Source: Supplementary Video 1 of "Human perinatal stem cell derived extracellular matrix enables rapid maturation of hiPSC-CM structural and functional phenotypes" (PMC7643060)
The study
The authors grow human induced pluripotent stem cell-derived cardiomyocytes (commercial iCell2) as connected monolayers on different extracellular matrix coatings for 7 days after thaw, and compare their structure, electrical activity and drug responses.

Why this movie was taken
It compares spontaneous electrical activity on three coatings, before and after E-4031 (500 nM), a hERG potassium channel blocker. It is a slide-style animation with a title and text labels; panels appear progressively, the left column first. Columns, left to right: Matrigel (mouse-derived), CELLvo Matrix (from human bone marrow cells), Matrix Plus (from human perinatal stem cells; labelled "CELLvo Matrix Plus"). Top row: baseline; bottom row: with E-4031. Grey-scale panels appear to be optical mapping; the paper's methods describe the voltage-sensitive dye FluoVolt filmed at 200 frames per second, where brighter should mean depolarised, but the dye and rate are not confirmed for this file. Playback speed, panel size and scale are not given; no clock is visible in the frames seen.

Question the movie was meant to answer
How does electrical activation of the monolayer look on each coating, and does it change with E-4031?

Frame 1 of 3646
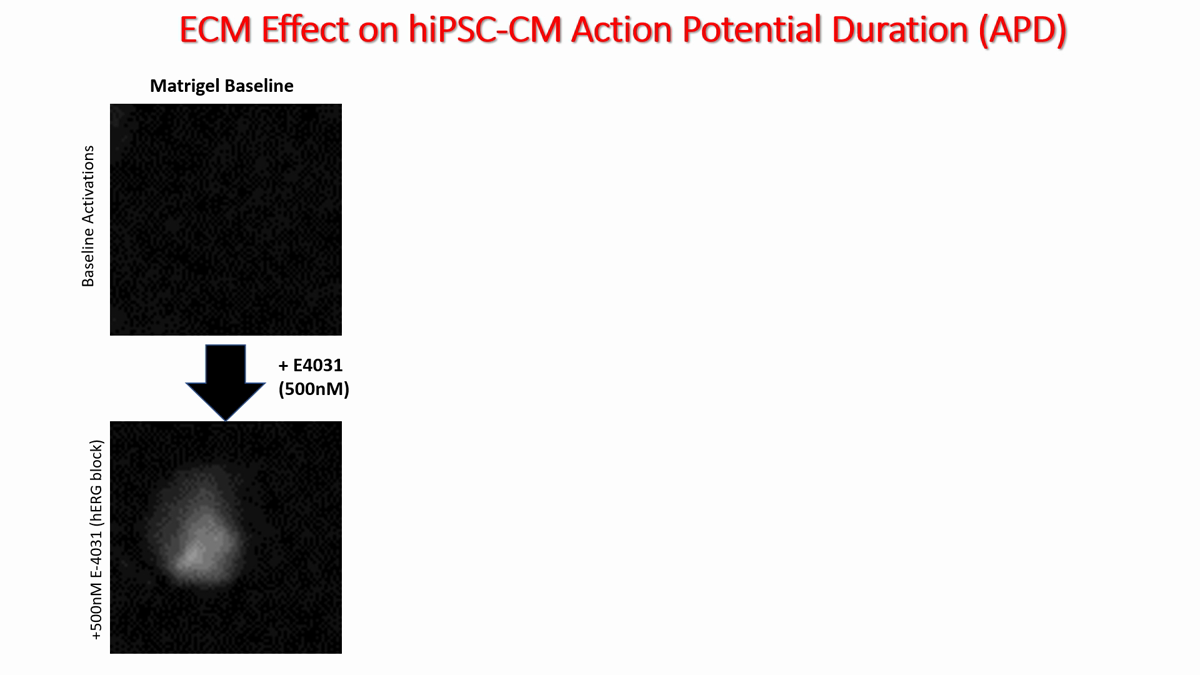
The system is a sheet of human iPSC-derived cardiomyocytes, electrically joined by gap junctions so that one cell's action potential can excite its neighbours. In such cells, sodium and calcium currents generally drive the upstroke, calcium current sustains the plateau, and potassium currents, prominently IKr through hERG channels, bring the membrane back to rest. Their relatively immature membranes often fire spontaneously, so a beat can start at a local pacemaker site and spread as a wave. E-4031 blocks hERG, so it should slow repolarisation and lengthen the action potential; the experiment asks whether the matrix beneath the cells alters activation and this response.

Only the Matrigel cultures are shown so far. The untreated sheet is probably between beats, since its signal is uniformly near background, as expected for resting membranes if brightness reports depolarisation. In the E-4031 sheet, a compact group of cells is depolarised, brightest toward one edge of the patch and fading into quiet surroundings. This could be a wave starting at a focus, or the last cells still repolarising after a beat; a single frame cannot separate the two. Nor does the contrast between sheets yet show a drug effect, because the two recordings may simply be at different phases of their beats.

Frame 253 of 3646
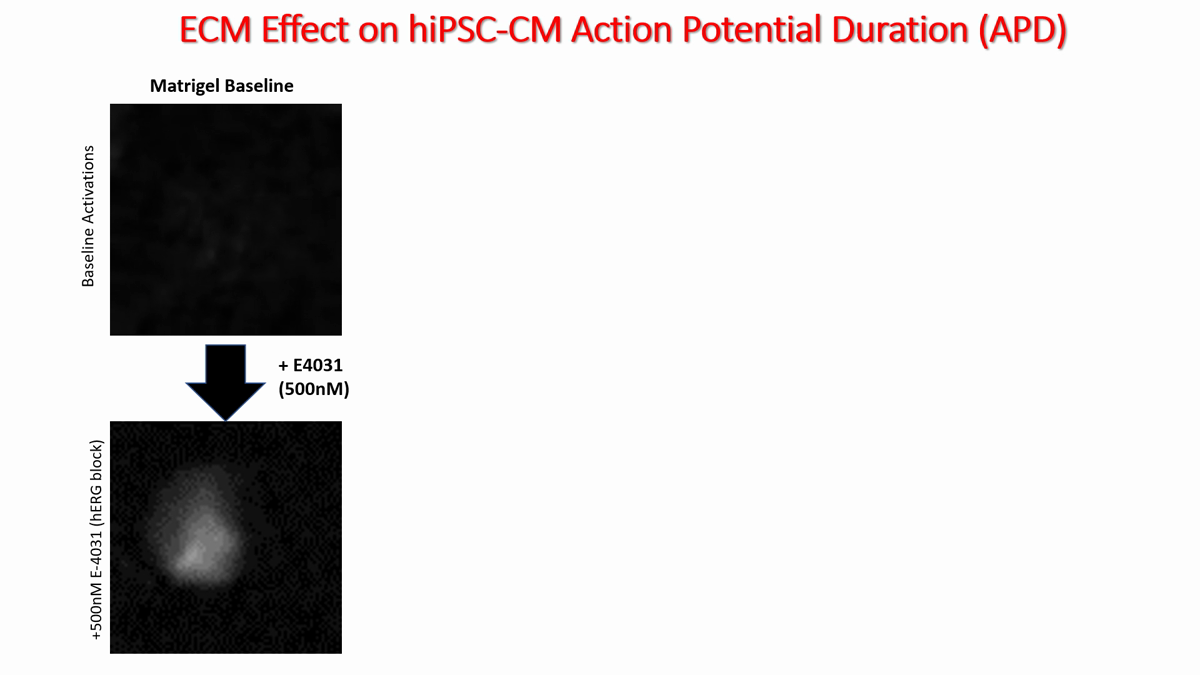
The untreated Matrigel monolayer fires one action potential and returns to rest. Its upstroke seems to start just off the centre: cells there are nearly at their peak while the rim, and the brightest edge most of all, have reached only about 40% of theirs. Within a few frames the whole disc is depolarised, so the impulse crosses the sheet faster than the action potential ends, as expected of well-coupled cells. Recovery runs inward, the rim going dark first and a small central group last, all within about 25 frames; outward potassium currents, including unblocked IKr, probably drive it.

The dark surround stays dark during the beat, so it probably lies outside the cell sheet. The brightest spot sits near the same edge as in the E-4031 panel and depolarises late here, so it probably reflects more cells or dye rather than a pacemaker focus. The E-4031 image is unchanged throughout, even in its noise, so that recording is apparently paused; its persistent brightness is not evidence of prolonged depolarisation.

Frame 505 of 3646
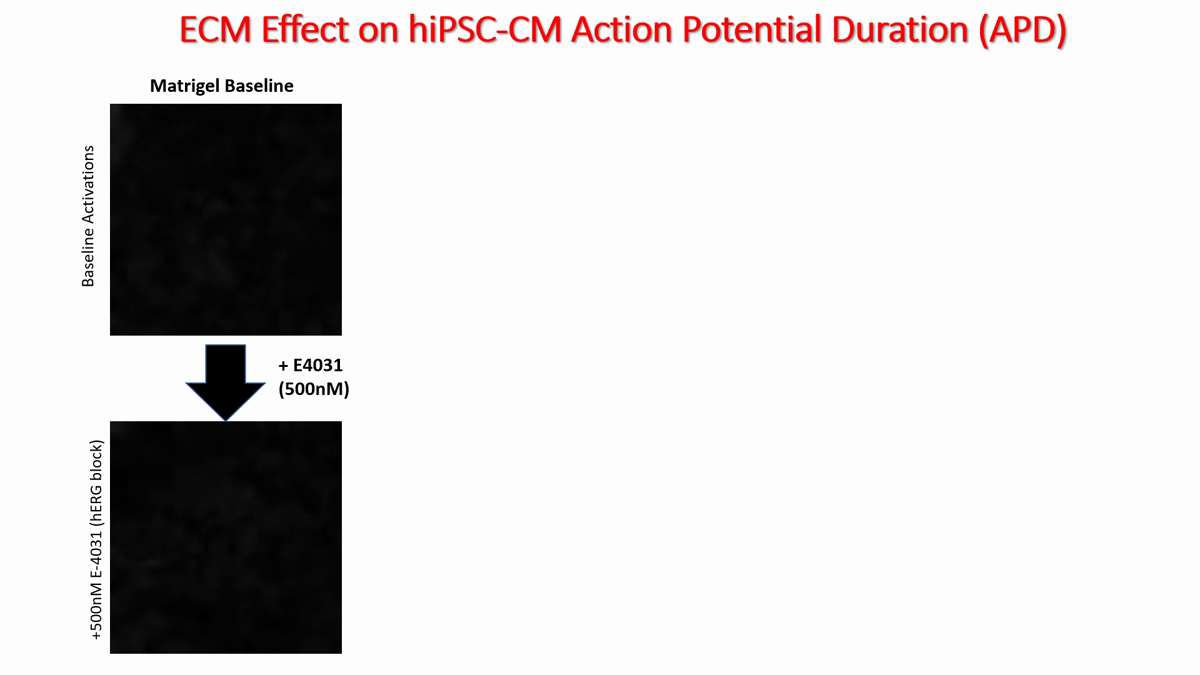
The untreated Matrigel monolayer fires twice more, about 150 frames after the first beat and again about 150 frames later, so its cells pace themselves regularly. The successive beats are not a short replayed clip, because the signal runs on continuously between them. Each upstroke is again most advanced just off the centre and reaches the rim within a few frames, and each recovery ends at the centre after about 25 frames. The cells therefore spend most of each cycle at rest, where a faint glow confined to the disc builds before each beat, perhaps slow pacemaker depolarisation.

The E-4031 recording has now started to play. Its cells fade from the held patch to a faint remnant at the usual bright spot, then to background. The held image was therefore the end of a beat, with the last cells finishing repolarisation. Despite hERG block, these cells can still return to near rest, probably through IKs, declining calcium current and whatever IK1 they have, which is often small in such cells (PMC3396384). Whether repolarisation is slower cannot be judged until a complete treated beat is seen.

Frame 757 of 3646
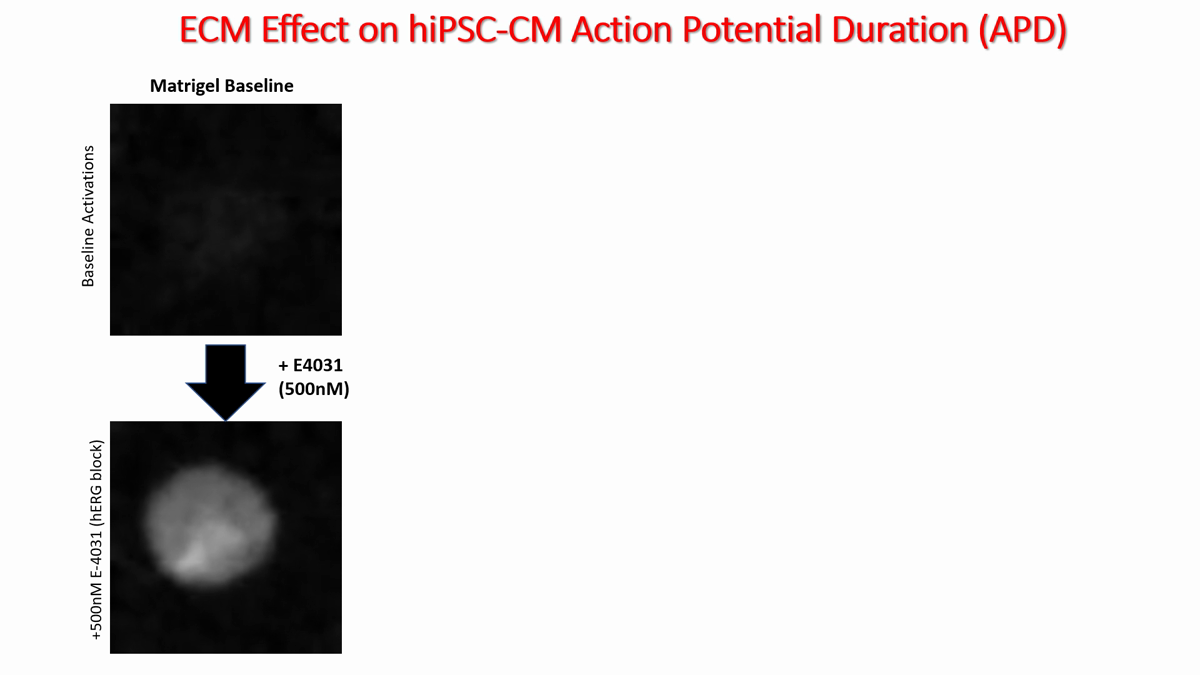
The E-4031-treated Matrigel monolayer now shows two separate beats, so hERG block has not stopped the cells from pacing themselves. Its first complete action potential lasts about 84 frames, against about 25 for the untreated sheet, which fires and recovers entirely while the treated cells are still depolarised. If both recordings play at the same speed, losing IKr has slowed repolarisation roughly threefold.

The treated upstroke again seems to begin just off the centre and to reach the bright edge last, within a few frames, so the drug has not visibly changed how the impulse spreads. Recovery does change. The untreated cells finish at the centre, whereas in the treated sheet the cells opposite the bright edge return to rest first and a patch at that edge stays depolarised longest. Late firing can explain only a few frames of that delay, so these cells probably have less remaining repolarising current.

After resting together, the treated cells fire again, and by the current frame every part of the disc is on a plateau.

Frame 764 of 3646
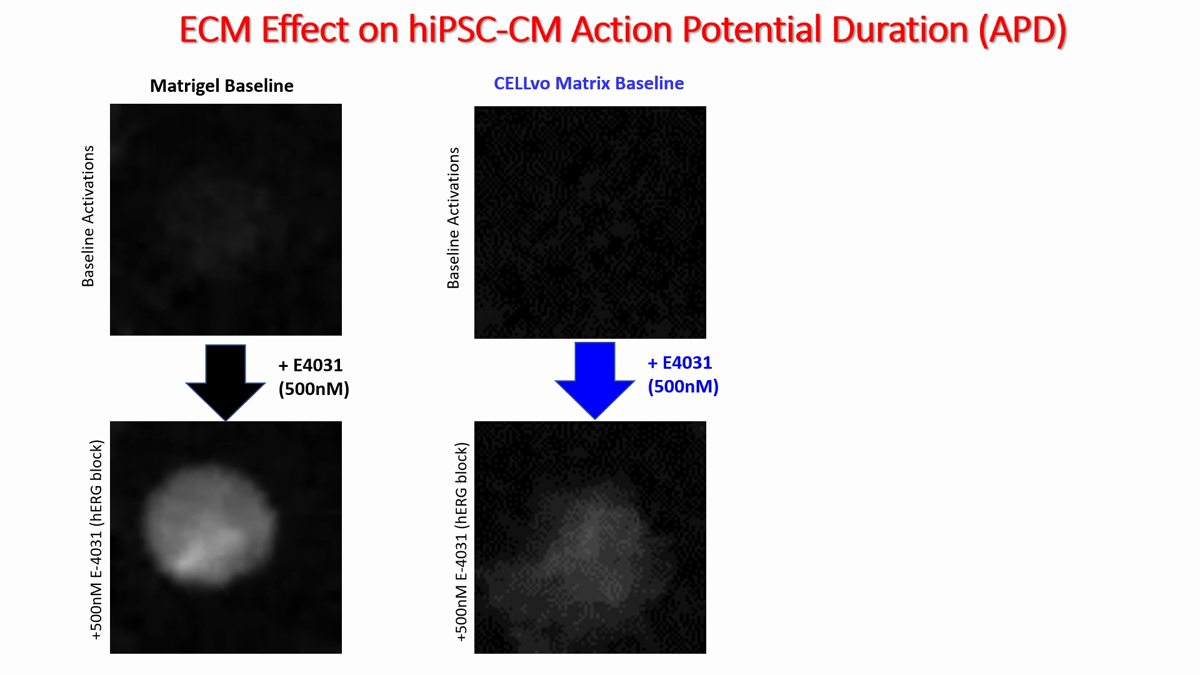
The human cardiomyocytes grown on CELLvo Matrix now join the comparison, and they raise a new question: whether a different matrix alters how the sheet fires and recovers. In other work, matrix acting through integrins can affect cardiomyocyte maturation, including gap junctions and ion channels, but nothing here shows that yet. The untreated CELLvo sheet is near background, so its cells are probably at rest. The E-4031-treated sheet has a dim, soft-edged patch, suggesting that some cells are partly depolarised, either late in repolarisation or early in a beat. Both recordings may be held on a first image, as the treated Matrigel one was, so neither timing nor drug effect can be read.

The treated Matrigel cells remain depolarised across the disc with almost no fading, consistent with a plateau in which calcium current balances the remaining potassium currents. The interval is too short to show a prolonged action potential. Their untreated counterparts stay near rest.

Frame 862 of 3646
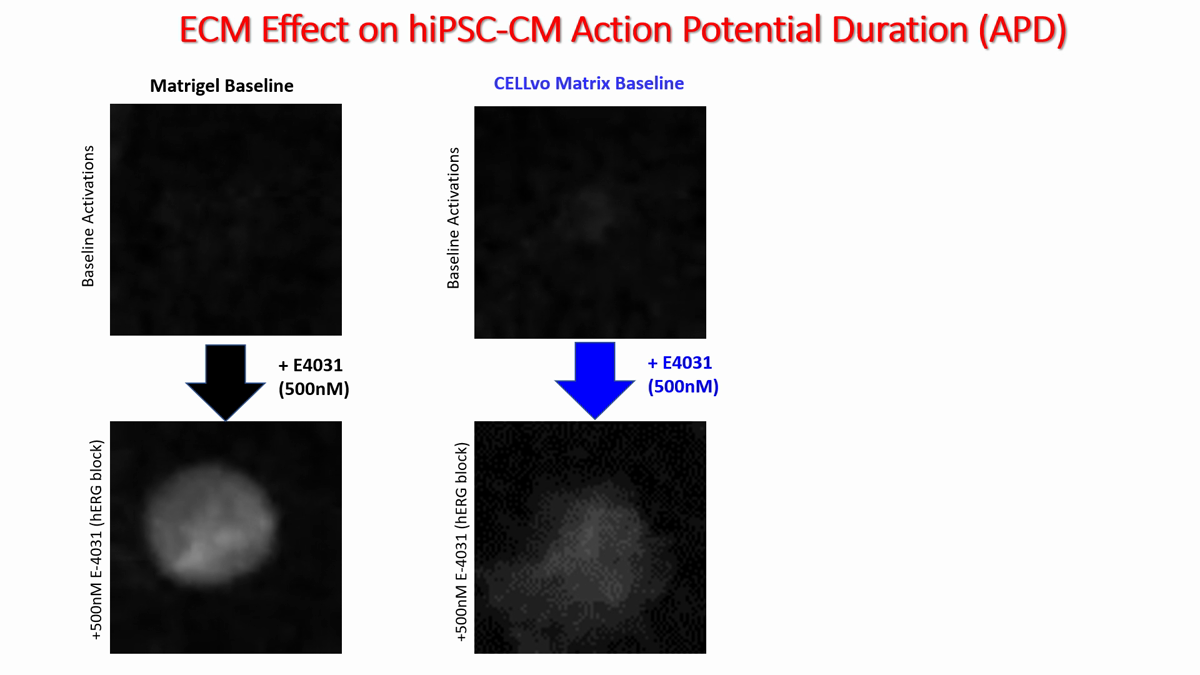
The E-4031-treated Matrigel cells are excited again before their previous beat has ended everywhere. Their plateau outlasts an entire untreated beat: the untreated sheet depolarises and recovers while treated cells are still largely depolarised.

Treated cells opposite the slow-recovering edge repolarise first, and recovery spreads across about half of the disc. Then the recovered half fires again. The new upstroke starts at one end of the border with the still-depolarised cells and runs along the recovered side within a few frames, while the slow edge simply continues its plateau without a clear new rise. Current from those late cells probably re-excited neighbours that had regained excitability. An early afterdepolarisation, by reactivated calcium current, could have started it near the border, though none is visible at the slow edge. An ordinary pacemaker beat is less likely, because the earlier beats were most advanced near the centre. The front moves between frames in mid-recording, so an edit is unlikely. E-4031 is known to produce early afterdepolarisations in such cells (PMC3396384).

The untreated CELLvo recording has started, and a faint central signal may be early depolarisation. Its treated counterpart is unchanged even in its noise, so it is apparently held.

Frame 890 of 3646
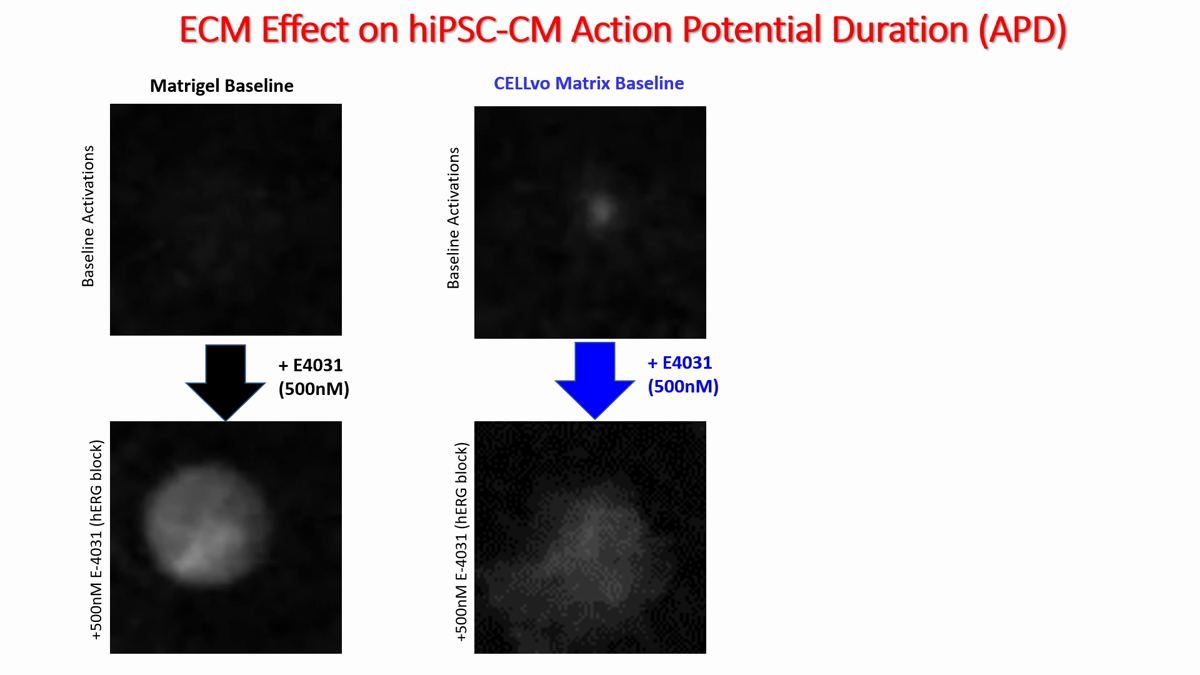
The untreated CELLvo monolayer fires a complete beat, and its cells do not all fire and recover together. The faint central signal I noted grows into a broad depolarised area, brightest at the centre. The outermost cells then light up while the centre is already dimming slightly, so the impulse probably spreads outward from a central pacemaker region.

Recovery runs the other way: peripheral cells return to near rest while central cells are still strongly depolarised, and only a small central spot remains. That is more than a uniform fade of a brighter area. If the centre did fire first, its cells have the longest action potentials, perhaps through weaker repolarising current; local thickness, dye loading or contraction could exaggerate the difference.

The E-4031-treated Matrigel cells stay depolarised through this whole beat, beginning to recover again opposite the slow edge. This supports prolongation, if playback speeds match. Their untreated counterparts rest, and the treated CELLvo recording remains held, so its drug response is still unknown.

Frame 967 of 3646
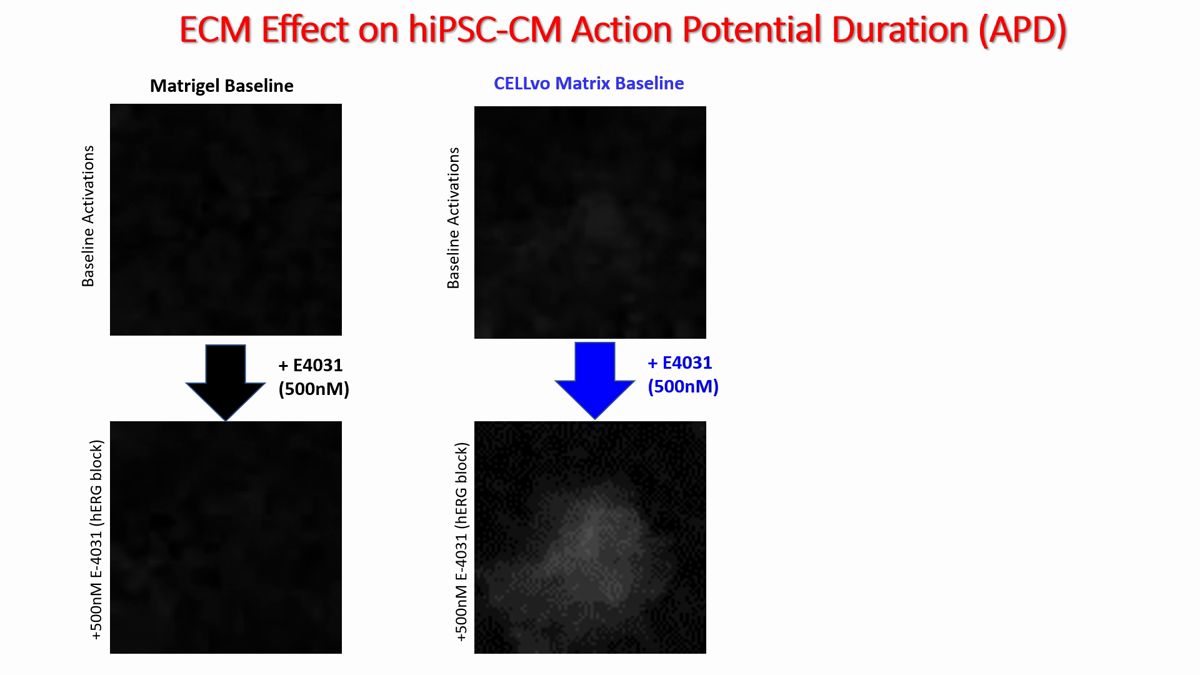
The E-4031-treated Matrigel cells now finish repolarising, and recovery crosses the sheet as a wave. Cells opposite the slow edge return to rest first, then the depolarised area narrows to a small patch at that edge and vanishes. This time those late cells do not re-excite their neighbours, so the earlier early re-firing does not follow every beat.

The untreated Matrigel sheet fires in the middle of this recovery and reaches rest at about the same time, so its action potential is far shorter if playback speeds match. Its last faint signal lies nearer the centre, not at its brightest edge. Brightness alone therefore does not mark late recovery, and hERG block may be exposing regional differences in the remaining repolarising currents.

The untreated CELLvo cells complete recovery and rest; a very faint central signal now may be the next beat starting at the suspected pacemaker region, but it is barely above noise. The treated CELLvo recording remains held.

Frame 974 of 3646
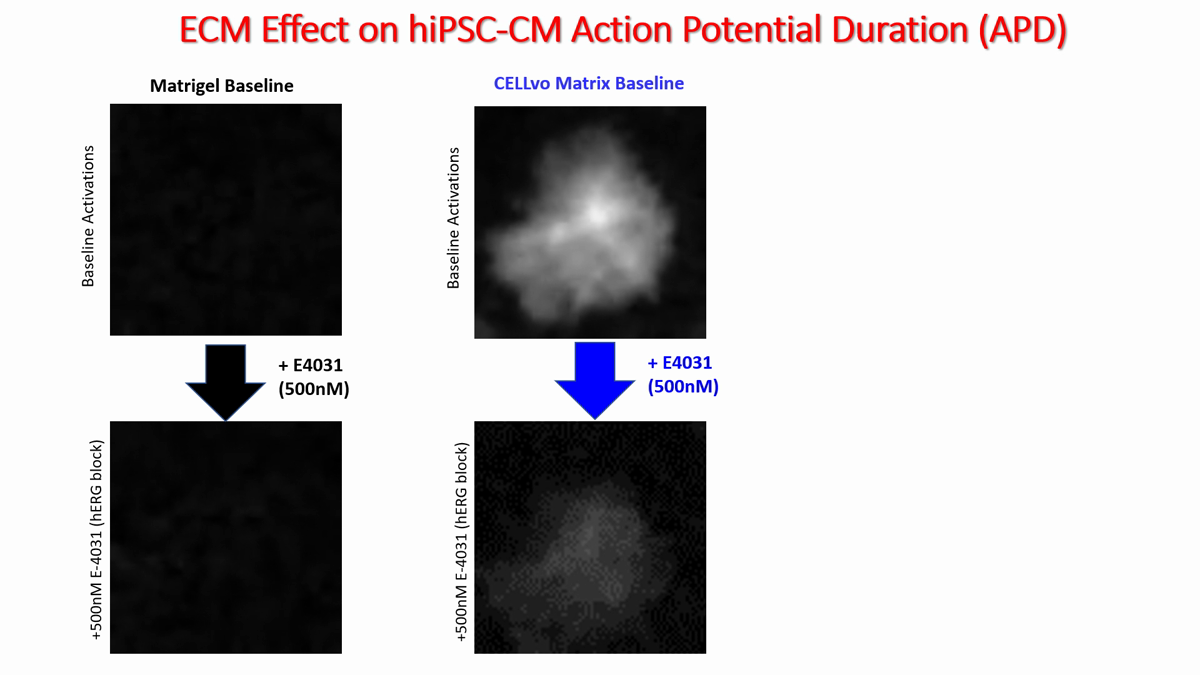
The untreated CELLvo monolayer fires again, and its second beat begins much like the first, which strengthens the case for a central pacemaker region. The faint central signal I hesitated over was probably the true start. The cells there may depolarise slowly to threshold, after which inward sodium and calcium currents and gap-junction coupling would recruit their neighbours. Most of the sheet becomes depolarised within a few frames, strongest at the centre, while the outermost cells remain near rest, as expected of an outward-moving wave. The ragged boundary suggests uneven conduction, although patchy cell density or dye could also shape it. The depolarised area then barely changes, so the impulse may be slowing toward the periphery, or the movie may be repeating a recorded image.

Both Matrigel sheets stay at rest. The treated CELLvo patch is unchanged, still a held image, so its drug response remains unknown.

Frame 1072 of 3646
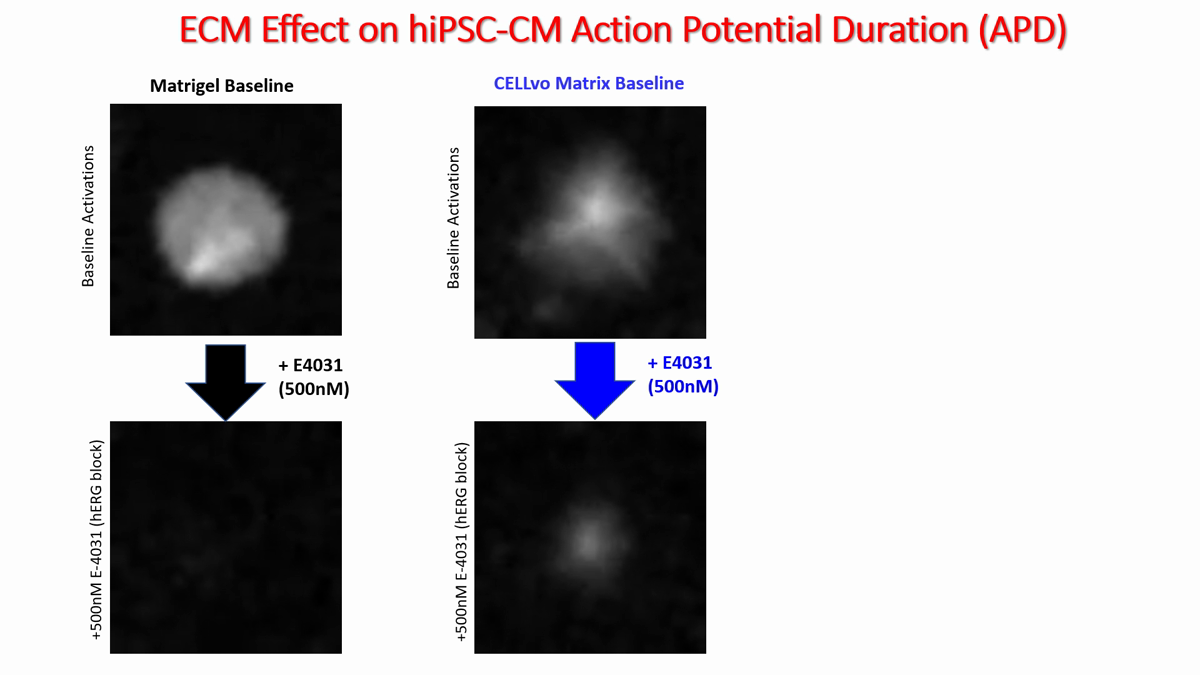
The cardiomyocytes on Matrigel appear to drift slowly toward threshold before each beat. A very faint glow builds across the treated disc before its cells fire, and a similar one grows in the untreated sheet before its upstroke, while the dark surround does not brighten. This fits pacemaker depolarisation, probably through funny current and calcium-driven sodium-calcium exchange; drift of the illumination alone would not be confined to the cells. The treated upstroke is followed almost at once by the same late-recovery picture with which that recording opened, so the recording has restarted. The quick recovery is therefore not physiology and says nothing about re-firing.

The untreated CELLvo cells finish their beat with only the centre still depolarised, repeating the earlier late central recovery. After a rest they fire again, the centre furthest ahead; a detached dim patch near the rim was probably reached early by an uneven wavefront.

The treated CELLvo recording is now playing. Its cells complete an unseen beat's recovery, rest together, then show a compact central signal. After that rest it is probably a new beat starting at a pacemaker region, so prolongation cannot yet be judged.

